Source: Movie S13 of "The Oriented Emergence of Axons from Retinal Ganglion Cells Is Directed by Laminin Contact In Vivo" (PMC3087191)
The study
The authors use time-lapse imaging of zebrafish retinal ganglion cells (RGCs), in culture and in living embryos, to ask what determines where on the cell the axon emerges, and test the role of the extracellular matrix protein Laminin 1 (Lam1).

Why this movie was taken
It belongs to the culture experiments with Lam1-coated beads. Retinas from ath5:GAP-RFP embryos injected with Kif5c560-YFP RNA at the one-cell stage were dissociated and plated on poly-L-lysine with scattered Lam1-coated 1 µm polystyrene beads. Magenta: GAP-RFP, expressed in RGCs. Green: Kif5c560-YFP, a kinesin-1 motor domain used as a marker of axonal microtubules. Beads and bead clumps are visible by autofluorescence and are circled in white in the first frame only. Single panel; the printed clock (h:min:s.ms) runs from 0 to about 16 h over 33 frames, about 30 min apart on average. No scale bar is visible in the frames supplied.

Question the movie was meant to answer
Where is the Kif5c560-YFP signal within a cultured RGC over time, and does contact between neurites and Lam1-coated beads affect its distribution?

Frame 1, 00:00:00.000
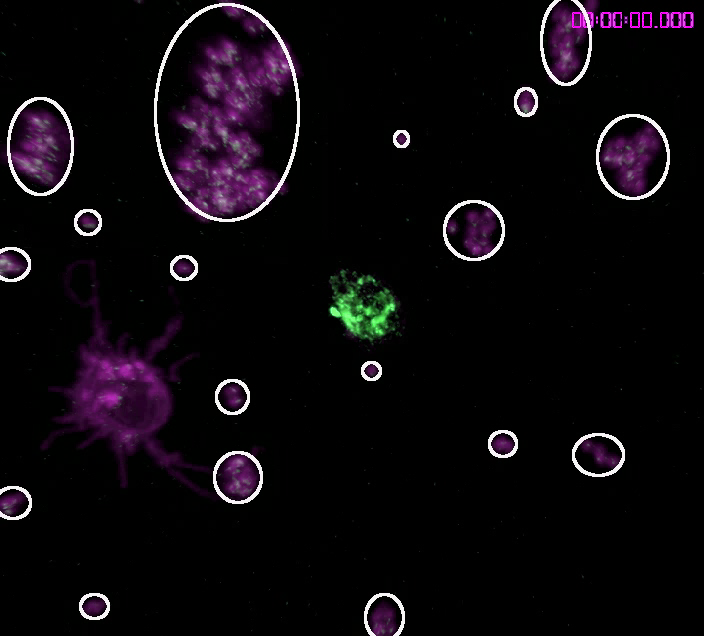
An isolated retinal ganglion cell (RGC) must pick one of several similar neurites to become its axon. Kinesin-1 walks toward microtubule plus ends and prefers the stable, modified microtubules typical of axons. In other cultured neurons, its constitutively active motor domain, Kif5c560, visits different neurites before settling in the future axon. Here the retina's oriented basal lamina is gone, and Lam1 is offered only as scattered beads on poly-L-lysine. The test is whether a neurite that touches Lam1 captures the motor, as expected if Lam1 locally biases microtubules toward an axonal state.

At the start, the GAP-RFP-positive RGC is attached and multipolar, with many short, fine protrusions and a few longer neurites around its soma. One neurite has forked, and its thin branches reach the edge of a bead clump, so contact is likely already made. The intracellular GAP-RFP spots are probably Golgi or endosomal membrane. This cell shows almost no Kif5c560-YFP, so its motor preference cannot yet be read.

A second, compact cell holds strong, patchy Kif5c560-YFP but has no clear neurite and hardly any GAP-RFP. It may be an RGC yet to switch on ath5, another retinal cell type, or an unhealthy cell. One bright patch lies at its edge, but without a neurite, that does not show polarization. A single bead lies close by, apparently untouched.

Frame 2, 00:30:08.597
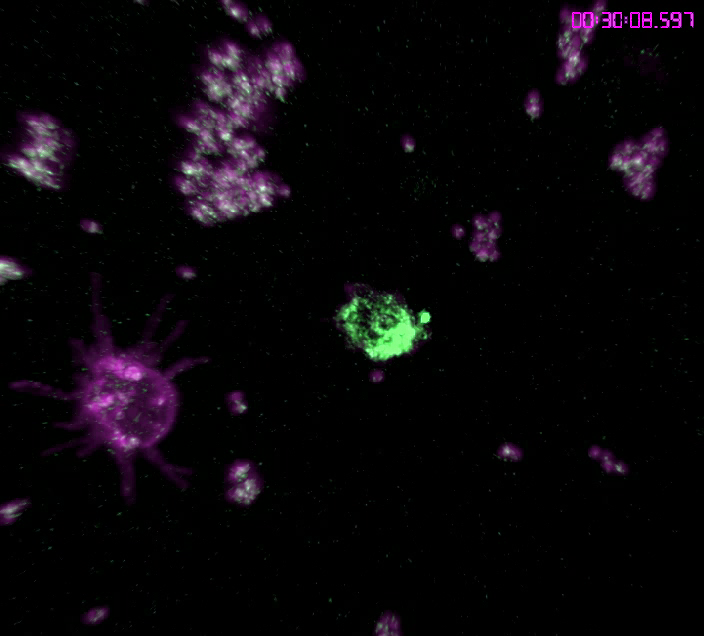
The Kif5c560-YFP cell has redistributed its motor: signal that was patchy around the soma now concentrates along the side nearest the lone bead and extends toward the adjacent flank. The bright patch once at the opposite edge is gone, and a compact spot sits just outside this flank, perhaps at the tip of a very short process. The motor is probably following microtubules that shift as the soma reshapes or turns. The soma has moved closer to the bead, but contact is not evident, so Lam1 capture cannot be inferred. Beads also look brighter in the YFP channel, so the rise in intensity may not reflect more motor. Faint GAP-RFP now outlines part of the cell, making an RGC that is starting to express ath5 more likely.

The GAP-RFP-rich RGC remains multipolar. Its forked neurite has shortened and no longer reaches the bead clump, while another has lengthened on the far side. Its apparent bead contact was therefore transient or never adhesive.

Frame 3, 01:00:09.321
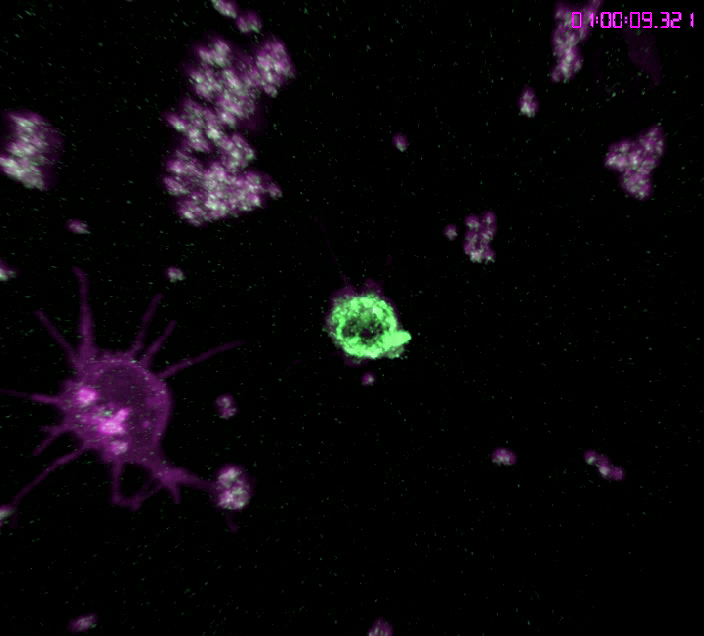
The Kif5c560-YFP cell is starting to become asymmetric: its motor now rings a dark centre, probably the nucleus, and fills a short, blunt protrusion on the flank where the compact spot lay. That spot was probably part of this outgrowth. Microtubules entering the protrusion would let the plus-end-directed motor build up there, though one stubby process does not yet make an axon. Its tip touches no bead, and the nearby lone bead remains just off the soma, so this early bias probably arose without Lam1 contact.

On another side, the same cell sends out very fine GAP-RFP-positive processes, one toward the large bead clump, with no detectable motor. They may be filopodia with few or no stable microtubules. This makes a live, young RGC more likely.

The GAP-RFP-rich RGC has lengthened several neurites. One now reaches a small bead cluster and another a bead on its far side, but without appreciable Kif5c560-YFP its response cannot be read.

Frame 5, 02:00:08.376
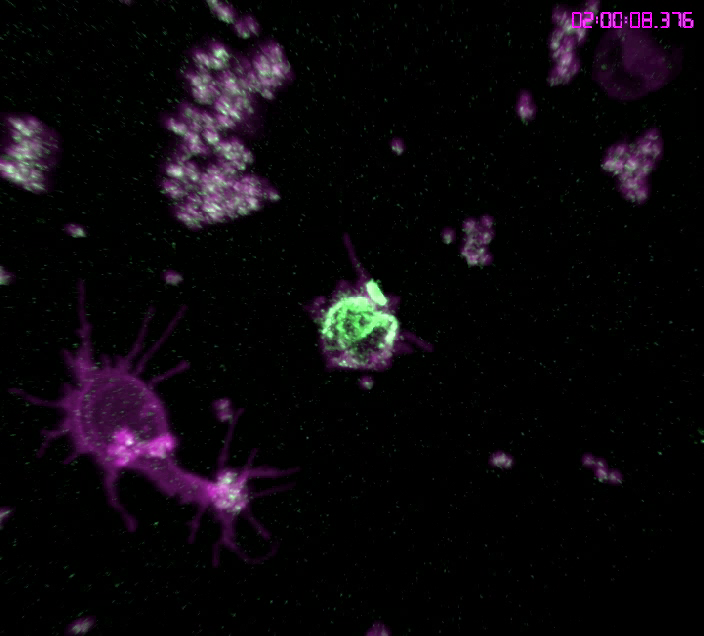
The GAP-RFP-rich RGC now favours its bead-contacting neurite. Within half an hour the thin branch became a thick trunk, and its tip now engulfs or overlies the small Lam1 bead cluster and sends filopodia out in many directions, like a growth cone. Integrin adhesion to Lam1 could anchor the tip and let microtubules and membrane enter. The intracellular GAP-RFP spots, probably Golgi or endosomes, have gathered at the trunk's base, consistent with supply directed into it, though the soma may also have turned. The neurite that reached a bead on the opposite side has retracted, so touching Lam1 does not guarantee stabilization. Without Kif5c560-YFP, axonal identity remains unproven.

The Kif5c560-YFP cell lost its stubby protrusion within half an hour, so the bias I noted earlier was transient. Its motor returned to the soma, and a compact patch now sits on a different side, near the base of a thin GAP-RFP process. No bead contact is evident there, suggesting motor preference still wanders without Lam1.

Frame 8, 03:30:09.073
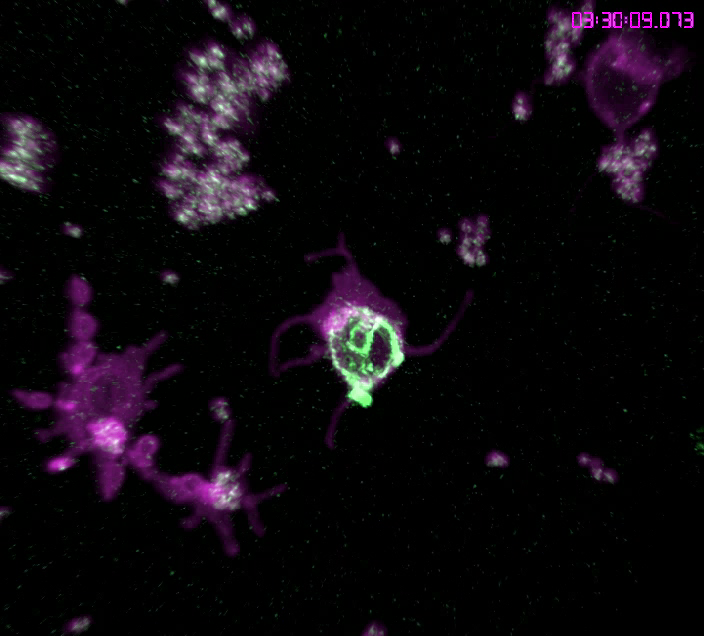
The Kif5c560-YFP cell now extends several GAP-RFP-positive neurites while its motor keeps relocating, and it has grown onto the lone Lam1 bead. The motor first gathered at the base of the neurite opposite that bead; fine processes reached around the bead at about 02:30, and by 03:00 the margin of the soma had spread over it. By 03:30 the brightest motor patch lies beside the covered bead. This is the first hint of Lam1 capture, but the neurite beyond the patch holds little motor, and earlier patches moved without contact.

The GAP-RFP-rich RGC first pulled its soma and bright internal membranes into the bead-anchored trunk, then fell back. Its neurites have since become blunt and beaded, and the trunk has thinned into swellings, suggesting microtubule breakdown or osmotic or light stress. The axon-like preference I noted earlier may therefore not last.

A third, dim cell shows stronger GAP-RFP and has tapered into a process that reaches a bead clump, but has no evident motor signal.

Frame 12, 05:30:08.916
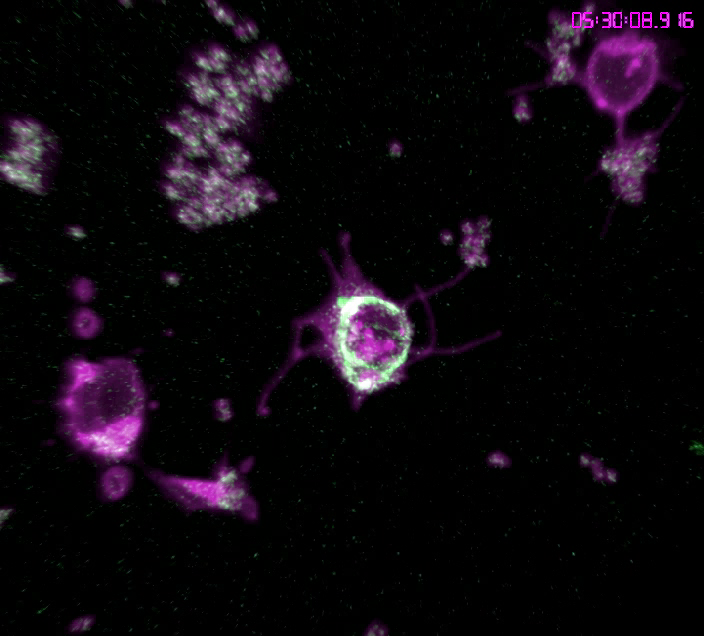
The Kif5c560-YFP cell is still sampling its neurites. Its compact motor patch left the lone bead within half an hour, so that capture did not last, although the soma margin still covers the bead. The patch moved to an adjacent flank, then over the soma, and at 05:00 sat as a compact mass well out among the neurites on the side away from the bead, with no bead evident there. By 05:30 it was back at their base. The remaining motor forms a ring around the nucleus, by then brightest on the side covering the bead, a possible weak response of the soma itself. Meanwhile another neurite has touched a bead cluster since about 04:30 without visibly gaining motor, so an hour of Lam1 contact is not enough here.

The GAP-RFP-rich RGC briefly sent a long thin process beyond its bead-anchored tip, but between 04:30 and 05:00 it lost that process, rounded up and left membrane blebs behind. The tip stays on its beads, barely connected or severed, suggesting adhesion outlasts a degenerating neurite.

The third cell spreads over its bead clump through a narrow neck and sends fine processes beyond it, still without detectable motor.

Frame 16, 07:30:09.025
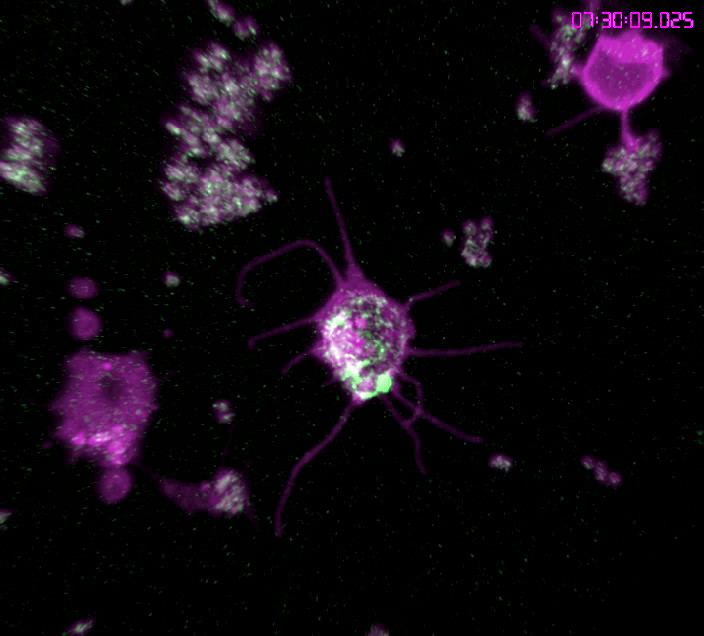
The Kif5c560-YFP cell still has no committed axon: its neurites elongate and retract while its motor shifts faster than any of them matures. The neurite I noted on the bead cluster let go by 06:00, ending a contact of about an hour or more without motor capture, so Lam1 has neither stabilized it nor recruited kinesin there.

The motor now looks like two pools. A compact, sharp-edged spot sat on the flank opposite that cluster at 06:00, on the cluster-facing side at 06:30, over the soma at 07:00, and by 07:30 at the base of newly extended neurites whose tips reach no bead. It could be a dense microtubule bundle or a motor aggregate. The patchy remainder instead masses on the side of the soma that covers the lone bead, strongly at 06:30 and 07:00, so Lam1 under the soma may hold it there, unless the centrosome and Golgi happen to lie on that side. The neurites, one of them long, carry almost no motor. Growth alone evidently does not make a process axon-like.

The third cell's GAP-RFP rises, probably as ath5 expression strengthens; its bead-bound process persists but lost its fine extension. In the blebbed RGC, internal membranes disperse and its bead-bound fragment fades, supporting degeneration.

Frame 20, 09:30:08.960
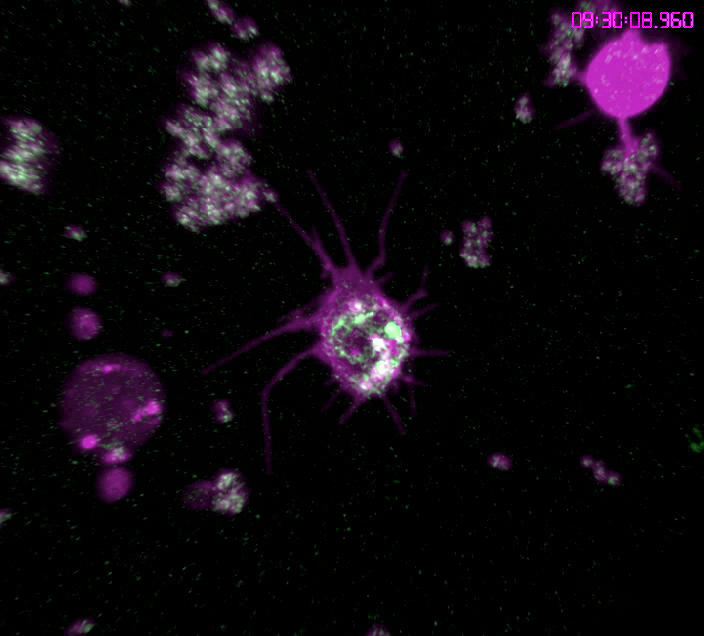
The Kif5c560-YFP cell now sends motor into the outer parts of its neurites, but only briefly. At 08:00 motor puncta line the distal part of one neurite that touches no bead; by 08:30 they are gone. At 09:00 another set appears in a neurite on the opposite flank, again without evident bead contact, and clears by 09:30. Such visits suggest that several neurites temporarily offer microtubules kinesin-1 can follow, without Lam1.

Neurite contacts with Lam1 still capture no motor, but they are fleeting. A fine process meets the large clump at 08:00, another reaches a small bead at 08:30, another the small cluster at 09:00, and another the large clump at 09:30, none with distal motor and none evident for longer than one frame. Within the soma, diffuse motor lies opposite the covered bead at 08:00 but is back on the bead side from 08:30 to 09:30. The compact spot keeps its form as it circles the soma, separately from the puncta, so it may be an aggregate that reports polarity poorly.

The third cell's GAP-RFP strengthens; its bead-bound process persists while finer processes come and go. The blebbed RGC rounds into a smooth sphere with clumped membranes, probably dying.

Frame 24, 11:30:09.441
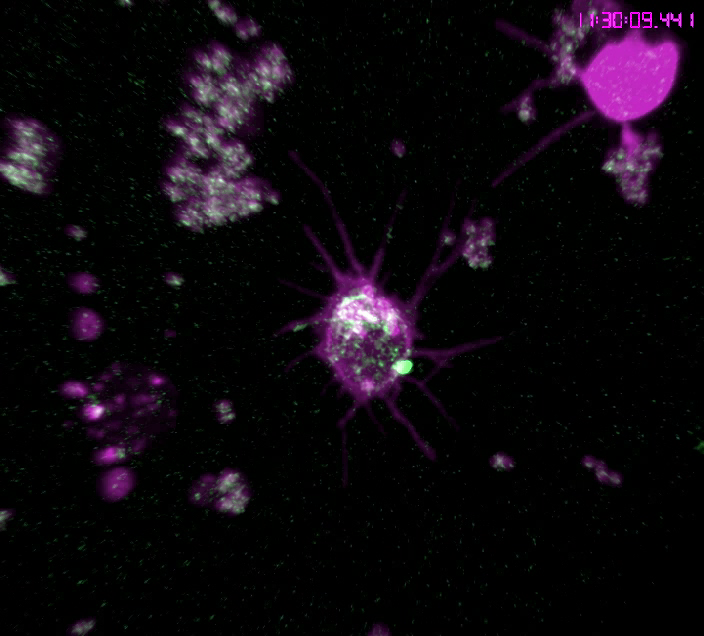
The Kif5c560-YFP cell still lets motor into neurites only for short visits. At 11:00 one neurite beside the compact spot thickened and carried motor along its shaft, without touching a bead; half an hour later it had thinned and emptied, while a short bead-free neurite across the soma held a little motor. Lam1-touching neurites still lack it: the large-clump contact was gone by 10:00, and a neurite has met the small cluster since 10:00, faint at 11:00 and forked at 11:30 with its other branch on the neighbouring single bead, without distal motor.

Inside the soma the diffuse motor stayed mainly on the side covering the lone bead until 10:30, then by 11:30 moved to the opposite side, at the base of the neurites pointing toward the large clump. The motor pool can evidently swing across the soma within an hour, with no bead contact visible on those neurites.

The compact spot crossed to the opposite flank by 10:30 and was back by 11:00, while the bright internal membranes, probably Golgi or endosomes, shifted independently. Rigid soma rotation therefore cannot explain all its movement.

The third cell, presumably a maturing RGC, extends several longer neurites off its beads while its bead-bound process persists. The blebbed RGC has collapsed into fading fragments, so it has almost certainly died.

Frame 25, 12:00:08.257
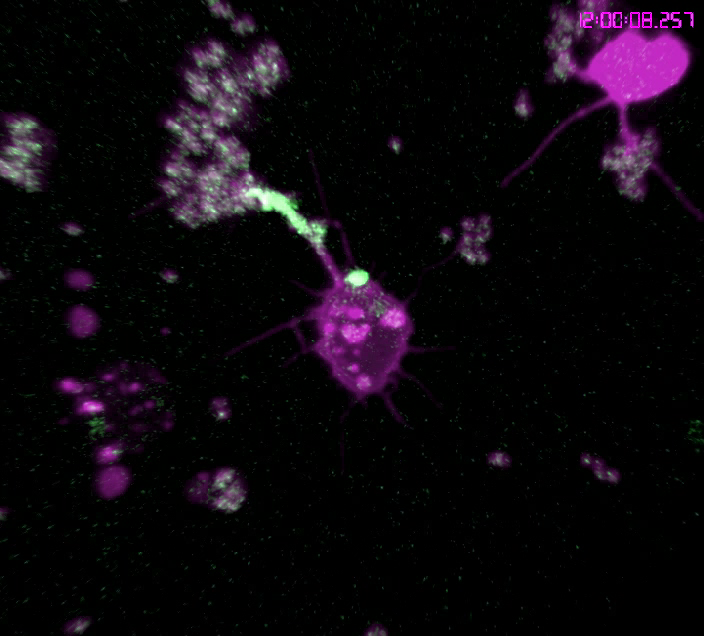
The Kif5c560-YFP cell has sent most of its motor into one Lam1-contacting neurite, its first strong polarization. Within half an hour, a neurite on the side facing the large bead clump reached the clump's edge, and motor now fills its thickened outer half right up to the beads, far brighter than bead autofluorescence. The soma has lost roughly 70% of its bright motor signal and the near shaft holds little, as expected if kinesin-1 runs to plus ends along outward-pointing microtubules. Lam1 adhesion may have stabilized those microtubules, or slowed the backward microtubule flow that keeps kinesin-1 out of most neurites in young rat neurons (PMC9635826), but contact and motor entry fall between frames, so their order is unknown.

A thin neurite still touches the small bead cluster and holds no motor, so the cell serves one Lam1 contact and not the other. The motor had already massed in the soma on the clump-facing side, which may have favoured this neurite. The compact spot now sits beside its base, perhaps following the same tracks. Several other neurites have thinned or shortened, consistent with competition.

The third cell now extends a long process past its bead clump.

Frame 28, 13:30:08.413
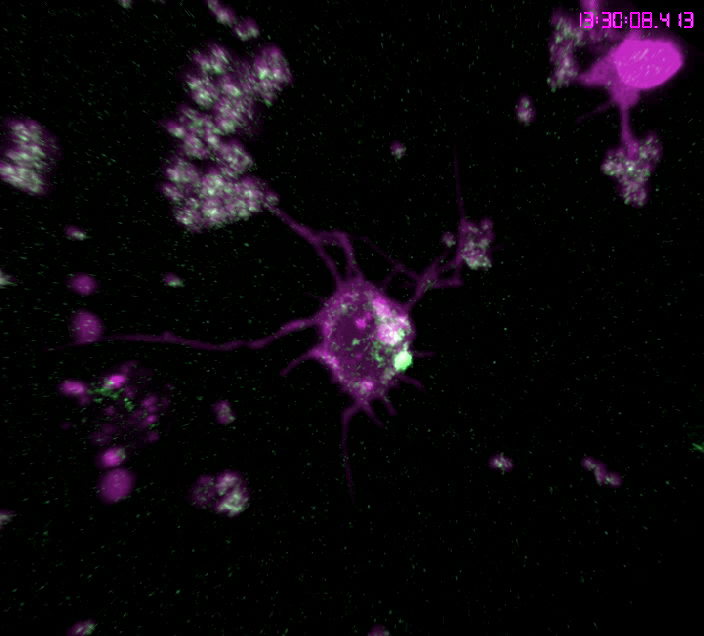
The Kif5c560-YFP cell's polarization toward Lam1 peaked and then reversed, without the neurite letting go. By 12:30 its motor had packed into the bead-contacting tip, with some over the clump itself, and the soma was almost empty. By 13:00 the neurite was clear and motor was scattered through the soma. At 13:30 motor gathers at one flank, near the base of neurites reaching the small bead cluster, but has not filled them.

The emptied neurite stays on the clump, so Lam1 contact is not sufficient to hold kinesin-1. Its microtubules probably lost stability, or began flowing back toward the soma, letting motor leave. Meanwhile the neurite on the small cluster, a thread at 12:30, had become a thick trunk by 13:00. It is a second anchored neurite, built up before it holds appreciable motor, so thickening and motor entry are separate steps.

The compact spot sat opposite the clump neurite at peak accumulation, weakening my suggestion that it followed the same tracks. Another long neurite has grown toward the dead RGC's remnants without detectable motor. A long process of the third cell seems to reach the far side of the small cluster at 13:00, so the two cells may share it, but that process has retracted by 13:30.

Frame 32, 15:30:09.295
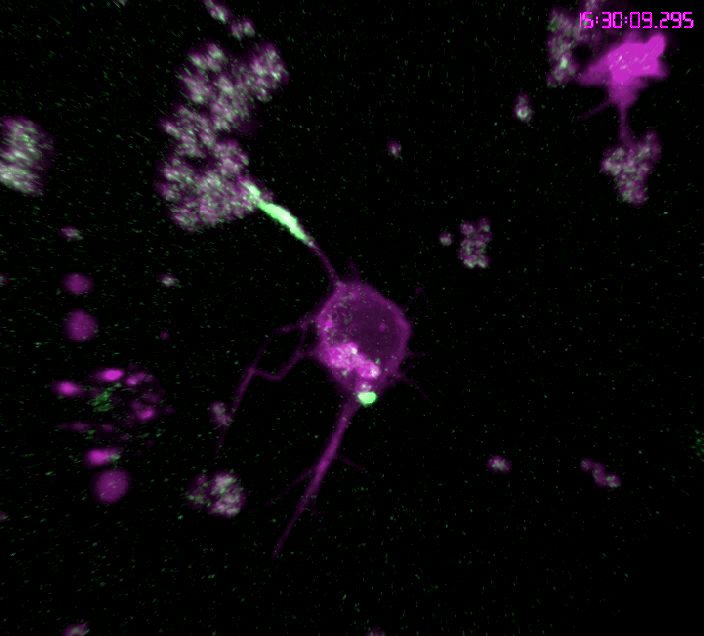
The Kif5c560-YFP cell now switches its motor between two Lam1-contacting neurites. At 14:00 motor packed the outer half of the neurite on the small bead cluster; by 14:30 most was back in the soma although that contact held, with a trace in the bent base of another neurite whose thin tip reaches a single bead. At 15:00 part of it returned to the cluster contact, where a process ran beyond the beads. By 15:30 that neurite had retracted and motor filled the outer part of the one on the large clump, leaving the soma almost clear.

Strong distal accumulation now recurs at Lam1 contacts, whereas the long neurite thickening opposite, with no bead on its shaft or tip, held only a few puncta at 15:00. Not every contact gains motor: a neurite reaching the beads near the dead RGC at 14:00 and a branched one running along the single bead at 15:30 are empty. Adhesion probably favours kinesin-accessible microtubules locally, and contacts may compete for a limited motor pool. Because motor leaves while contact persists, Lam1 biases polarity without fixing it. Earlier failed contacts may mean the cell has since matured.

The compact spot sits at the empty neurite's base, supporting an aggregate. The third cell's soma becomes angular, its bead-bound process persisting.

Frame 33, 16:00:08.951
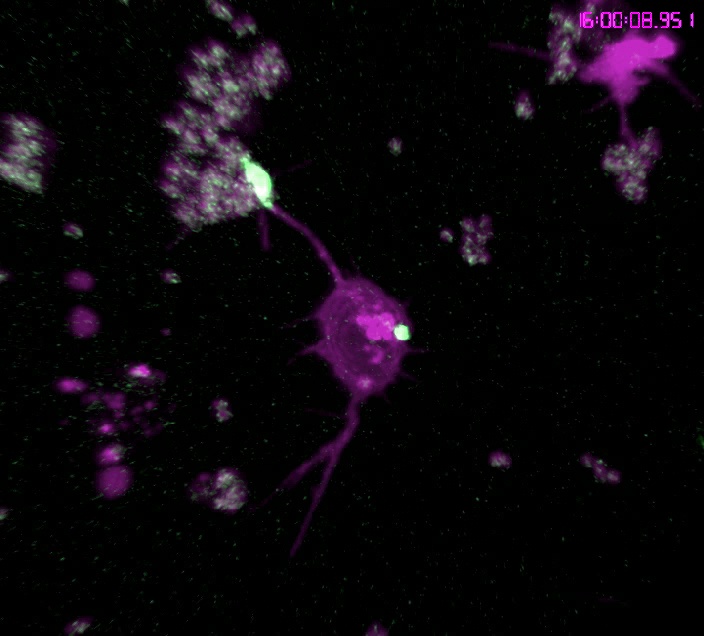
The Kif5c560-YFP cell ends the movie polarized toward Lam1: motor that filled the outer half of the neurite has run on to its tip and packed into a swelling against the large bead clump. The shaft and soma hold almost no diffuse motor, as expected if kinesin-1 keeps walking to plus ends that collect at the adhesion. The tip region now also bears short, motor-free side processes, suggesting active growth-cone-like membrane there.

The branched neurite that ran along a single bead has retracted to short spikes, consistent with competition, yet the long neurite opposite persists and forks without motor. It leaves the soma beside the bead the cell covered early on, and one branch tip now comes close to the beads near the dead RGC, so it is not wholly free of Lam1. Length, branching and Lam1 at the soma margin therefore do not predict where kinesin goes. Since the similar peak at 12:30 reversed within half an hour, this is a Lam1-associated bias, not proven commitment.

The compact spot and the internal membranes moved to the same flank, so soma rotation may explain this move. The third cell again extends long processes, still without motor.

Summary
Kif5c560 walks to plus ends along stable microtubules, so in a multipolar RGC its position reports which neurite is currently most axon-like. The one informative cell began compact, its motor patchy in the soma. It spread over a lone Lam1 bead by 03:00 and grew several GAP-RFP-positive neurites. Until 11:00 most motor stayed in the soma, usually densest on the side covering that bead, while a compact motor spot roamed separately. From 08:00 to 11:30 motor paid brief visits to bead-free neurites, while neurites touching beads stayed empty. At 11:30 the soma's motor swung to the side facing the large Lam1 clump. At 12:00 motor filled the outer half of a neurite touching that clump, packed into its tip by 12:30, and was back in the soma by 13:00. It then accumulated at a small bead cluster (14:00, 15:00) and again at the large clump (15:30 to 16:00). Lam1 adhesion probably makes microtubules locally accessible to kinesin-1, by stabilizing them or by slowing the retrograde microtubule flow that excludes the motor in rat neurons (PMC9635826). A second RGC first thickened a bead-bound neurite, then blebbed and almost certainly died. A third, without detectable motor, kept a bead-bound process.

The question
Partly answered. Kif5c560-YFP was mostly in the soma, with short neurite visits, until 11:30; afterwards it alternated between the soma and the distal parts of bead-contacting neurites. Every strong distal accumulation coincided with Lam1 contact (12:00, 12:30, 14:00, 15:00, 15:30, 16:00), while the long neurite opposite stayed nearly empty. Contact was not sufficient: contacts between 04:30 and 11:30 failed, the small-cluster contact stayed empty at 12:00 while the clump neurite filled, another contact was empty at 15:30, and motor left still-attached neurites by 13:00 and 14:30. Nor was it necessary for brief entry (08:00, 09:00, 11:00). In a companion recording with no beads described (Movie S1), an RGC also filled bead-free outer neurites and largely emptied its soma between about 11:30 and 15:00. The late onset here may therefore be maturation, with Lam1 choosing the site. In another, at a border between Lam1 and poly-L-lysine, motor visited the poly-L-lysine side before ending on Lam1. This movie supports a reversible bias toward Lam1, but has one motor-expressing cell, half-hour sampling and no uncoated-bead control, so it cannot prove causation or axon commitment.

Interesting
1. Early Lam1 contacts failed and later ones succeeded. Maturation is likely, given similar timing without beads; contact size or duration could also matter, since most early neurite contacts were thin or brief. Moderate confidence. Test: present beads at set ages with optical tweezers, alongside uncoated beads and integrin blockade.

2. Motor left the large-clump neurite within half an hour while adhesion persisted, then switched between two Lam1 contacts. The small-cluster neurite thickened by 13:00, before motor filled it at 14:00. Adhesion, growth and microtubule state may therefore be separable, with contacts competing for motor. The switching is clear; the mechanism is uncertain. Test: image every minute with EB3, photoactivatable tubulin and a stable-microtubule reporter.

3. The soma held two motor pools. A compact spot roamed and persisted even when diffuse motor emptied into a neurite; it may be an aggregate, or motor on a centrosome-linked structure. The diffuse pool was usually densest over the covered bead from 03:30 to 11:00, which could be a soma-level Lam1 response or simply the position of the centrosome and Golgi. Moderately confident that the pools are separate, not in the cause. Test: FRAP, with centrosome and Golgi markers, a motor-dead construct and uncoated beads under the soma.

